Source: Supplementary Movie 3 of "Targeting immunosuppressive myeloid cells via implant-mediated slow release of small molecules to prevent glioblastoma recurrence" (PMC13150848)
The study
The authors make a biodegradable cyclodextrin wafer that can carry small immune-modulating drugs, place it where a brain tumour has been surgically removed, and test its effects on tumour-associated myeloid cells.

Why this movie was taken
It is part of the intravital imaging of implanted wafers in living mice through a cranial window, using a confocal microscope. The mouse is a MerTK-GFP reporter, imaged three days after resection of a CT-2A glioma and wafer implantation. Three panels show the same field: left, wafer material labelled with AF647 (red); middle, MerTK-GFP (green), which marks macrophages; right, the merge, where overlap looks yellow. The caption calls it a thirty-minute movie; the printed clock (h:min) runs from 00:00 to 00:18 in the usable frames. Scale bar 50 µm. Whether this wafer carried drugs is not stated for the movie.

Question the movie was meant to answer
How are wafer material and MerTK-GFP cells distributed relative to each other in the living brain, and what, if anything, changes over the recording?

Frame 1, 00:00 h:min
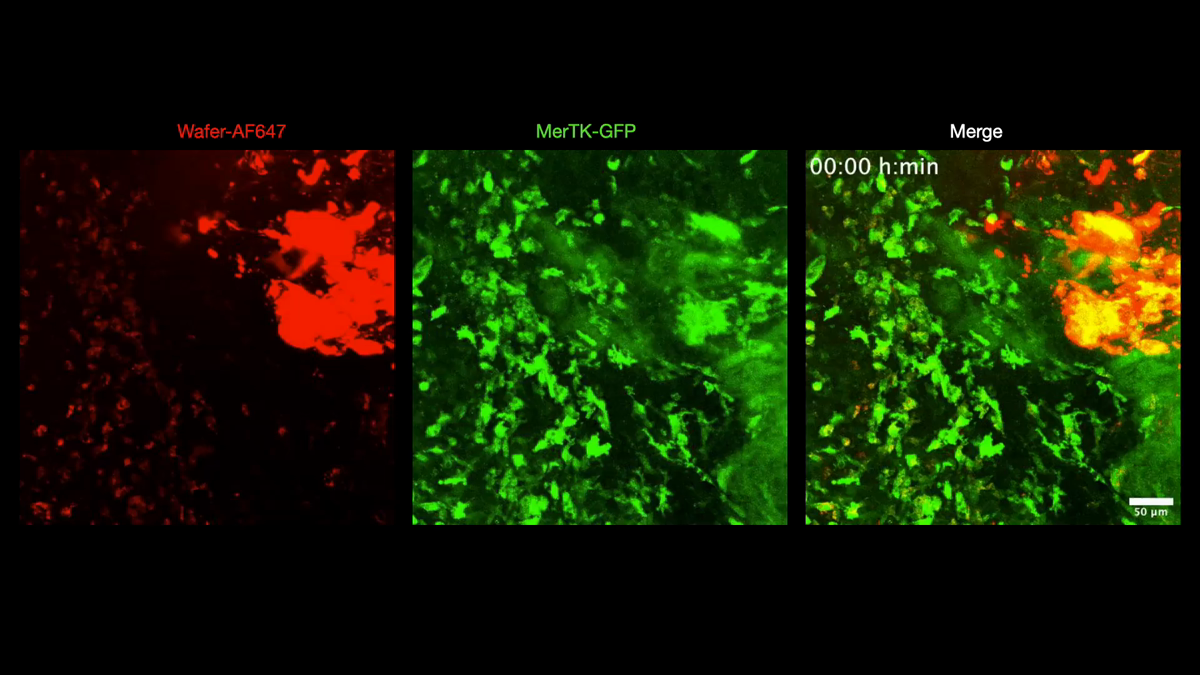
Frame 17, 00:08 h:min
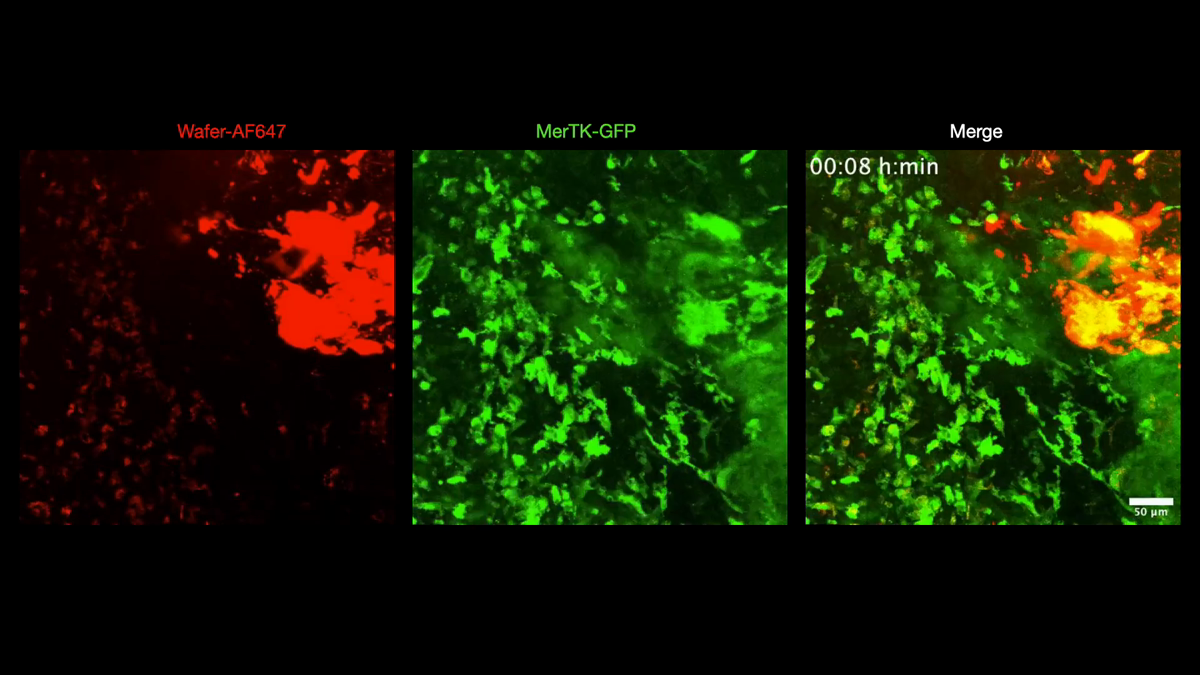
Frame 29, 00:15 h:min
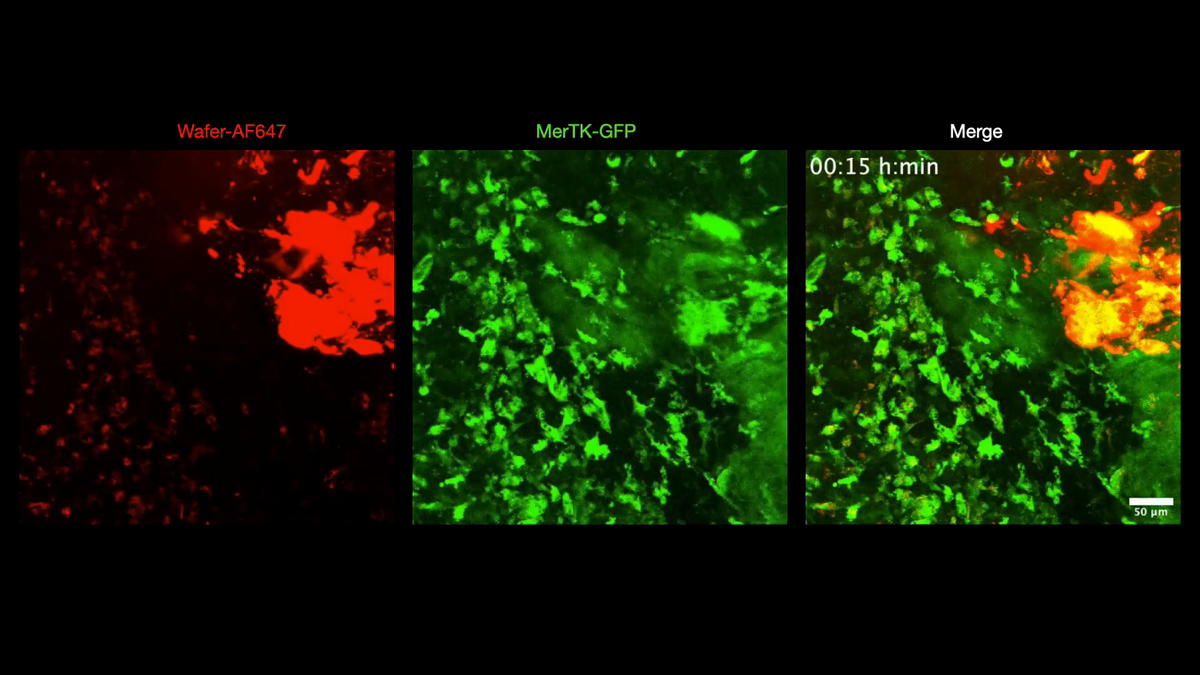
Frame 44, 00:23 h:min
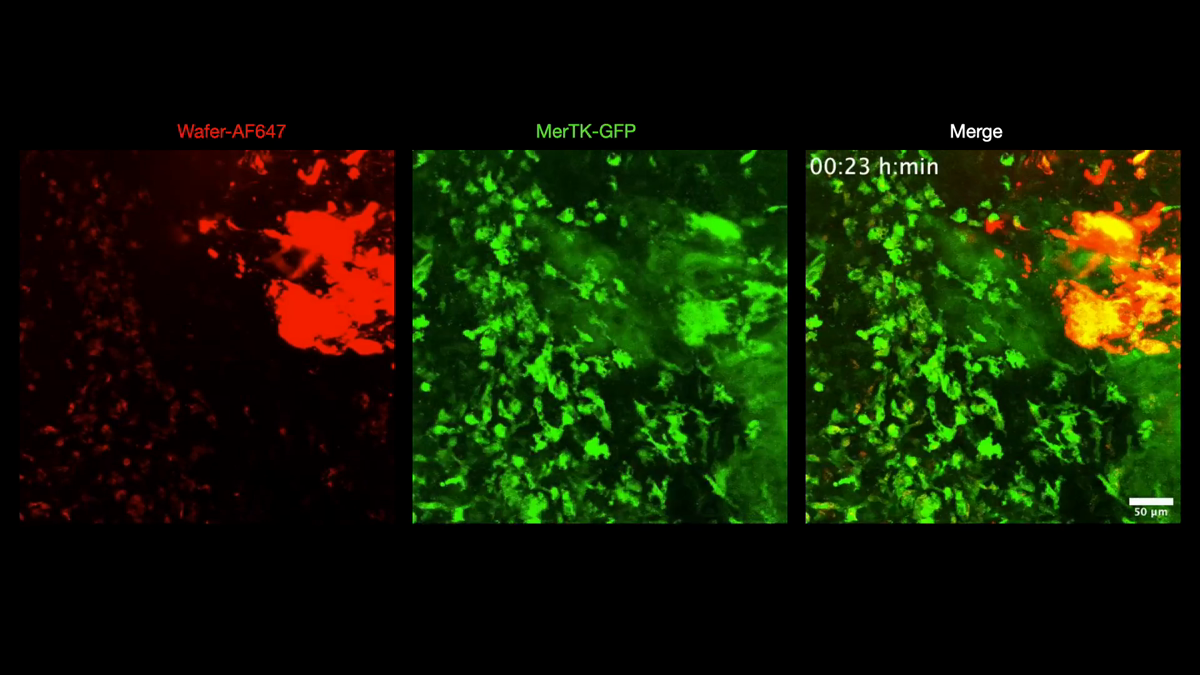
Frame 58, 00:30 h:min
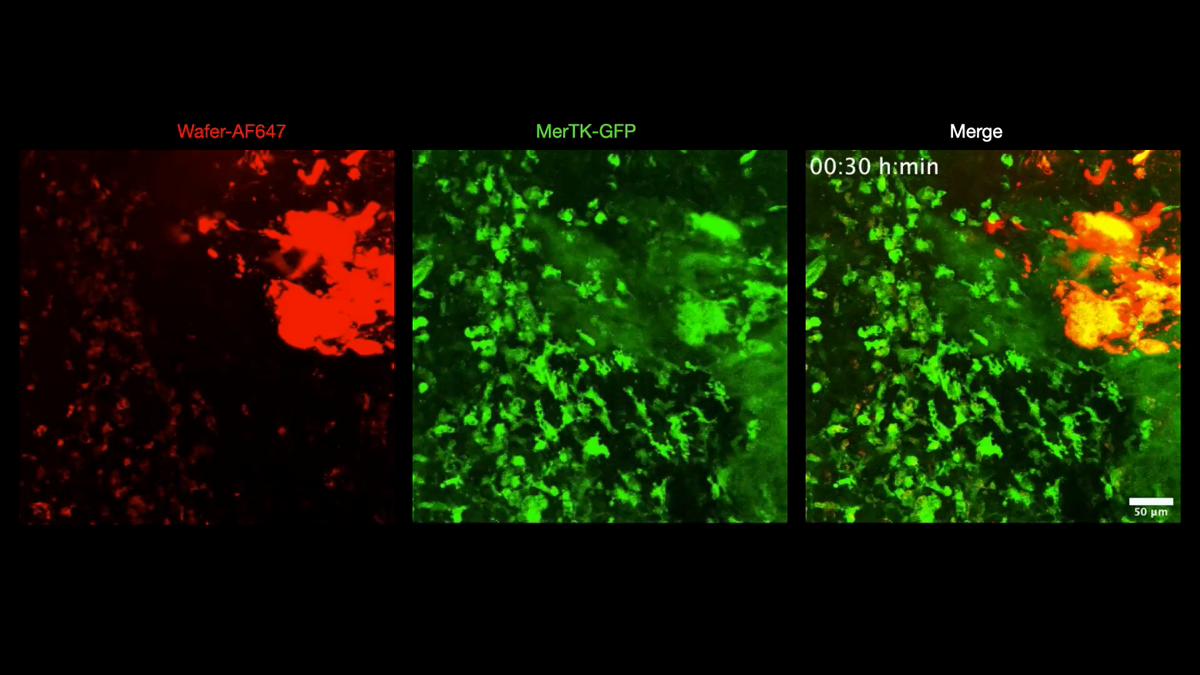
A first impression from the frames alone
Macrophages nearest the wafer carry the least label, while those farther out carry the most. Seen: the branched, bright MerTK-GFP cells in the dark space closest to the deposit show almost no AF647. The rounded and spindle-shaped cells richest in label lie mainly in the outer and lower crowd, beyond a zone with few labelled spots, and this layout holds for thirty minutes. Simple diffusion followed by local uptake would put most label next to the source. Inference: loaded cells may leave the wafer and be replaced by unloaded newcomers, uptake may depend on cell state, or fragments may have been scattered at surgery. Glare from the saturated deposit and depth could also distort the profile.

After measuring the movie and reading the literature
Most measurable macrophages beside the wafer lack label
In one field of one living mouse brain, about eight in ten immune cells in a crowd roughly 140-310 micrometres from the implanted wafer carry its dye, against about two in ten in the tissue below and beside the wafer, although cells touching the wafer cannot be scored and those above it are often labelled.

None of the tests that would settle the cause can be run: z-stacks, lineage markers, an unlabelled-wafer control and tracking over days are not available, and everything comes from one field in one mouse.

What is seen is uneven loading. Three days after implantation, 89 of 110 MerTK-GFP cells in the outer left crowd carry clear AF647 signal, against 8 of 45 in the dark space below the deposit and 2 of 12 in the haze beside it. Three later time points agree (72-82%, 17-29%, 7-14%). Of the cells within 60 um in those two near zones, only 2 to 4 of 9 to 16 are positive. The ranking survives three cut-offs and a block-wise test.

The first reader's title is too wide. Cells touching the deposit cannot be scored: 33-41 GFP objects were excluded, and the wafer itself fluoresces in green. In the strip above the deposit 6-8 of 11-13 cells are positive; there GFP cells sit against bright fragments, so uptake and spill-over are mixed. The claim therefore covers measurable cells below and beside the wafer only.

Distance alone does not explain the pattern: at 150-230 um, left cells have median label 30-41 and lower cells 3-6. Whether there is a sharp border is unresolved. A border chosen after the fact does slightly better than distance at three times and not at the fourth. Shape does not predict label within the crowd. Glare and lost sensitivity fit poorly; depth is untested.

Supplementary Fig. S11C adds history: few GFP cells on days 0-1, sparse cells with faint outer red on day 2, and on day 3 a bright outer crowd with a near zone newly filled by mostly unlabelled cells. Inference, about 35%: the outer crowd fed earlier and the near cells came later. Equally likely, 35%: geometry, with detached fragments or unseen wafer feeding the outer crowd. Lineage is possible at 15%; flow data show little label in TMEM119+ cells. Tracking found no outward movement in thirty minutes, which speaks against departure on that time scale only.

The paper shows this layout in S11C without discussing it; its movie caption mentions uptake by some TAMs closest to the wafer, which cells above the deposit may fit. The nearest opened study, PMC8880784, sorts myeloid motility and density by distance from a skin hydrogel, not internalised carrier, in the passages read. What is left as new is a zonal map of carrier label, a description whose cause is open.

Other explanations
1. Source geometry, 35%, equal to the leading reading. The wafer is a 3D object; the outer crowd may lie nearer unseen or already digested wafer, or fluid may carry material that way. For: detached fragments in S11C days 0-1; label depends on direction at equal distance. Against: no visible debris under the outer crowd on day 3. Needs z-stacks, unavailable.
2. Cell state or lineage, 15%. For: flow data show label mostly in CD11b+ and little in TMEM119+ cells (Fig. 3c). Against: shape does not predict label in the left crowd. Needs markers, unavailable.
3. Loaded cells leave the wafer, 8%. Tested only over 30 min and came out against: radial displacement red -0.15 +/- 0.24 um (n=211 tracks), green -0.24 +/- 0.27 (n=195). Days untested.
4. Optical artefact, 5%. Glare would raise red near the deposit; GFP is visible in the poorly labelled zone; faint spots are recoverable. Depth untested.
5. Far-red autofluorescence of the outer crowd, 2%. No unlabelled-wafer control; only 49% of red-spot area lies in GFP masks.

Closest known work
Nearest opened: PMC8880784. Same: 3-day intravital imaging of myeloid reporter cells by distance from a fluorescent implant. Differs: skin; motility and CD206 cell density rather than internalised material, in the passages read. Left as new: the zonal map of carrier label in brain.
PMC13150848 (source, opened): same field and uptake, no profile stated.
PMC10047285 (opened): phagocytic microglia spread through the spinal parenchyma rather than at the fibrin implant, attributed to diffusing degradation products; no labelled cargo, months later.
PMC11603899 (opened): myeloid zones after GBM resection; no cargo map in passages read.
PMC10965546 (abstract only): lysine-crosslinked polyglucose particles taken up by macrophages; no implant-edge map in the abstract.
All ten searches used; the last gave no closer title.

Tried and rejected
Came out against the reading: strip above the deposit often labelled (6-8 of 11-13); my step-not-gradient claim lost most of its advantage with all cells and failed at frame 56; no outward cell movement in 30 min.
Rejected: a profile set by distance to the visible deposit alone (label differs about 5- to 14-fold between directions at equal distance); rounded shape as the cause within the crowd; eccentricity difference (p=0.49, a check, on 118 finite cells); glare or lost sensitivity; GFP bleed-through (rho -0.07 to 0.17, a check, whose GFP column had 55 non-finite values at frame 2).
Tracker check: outer red spots move at 0.42-0.46 um/min, near-deposit red objects 0.16.
A check segmentation is superseded by; a check returned nothing and was rerun.

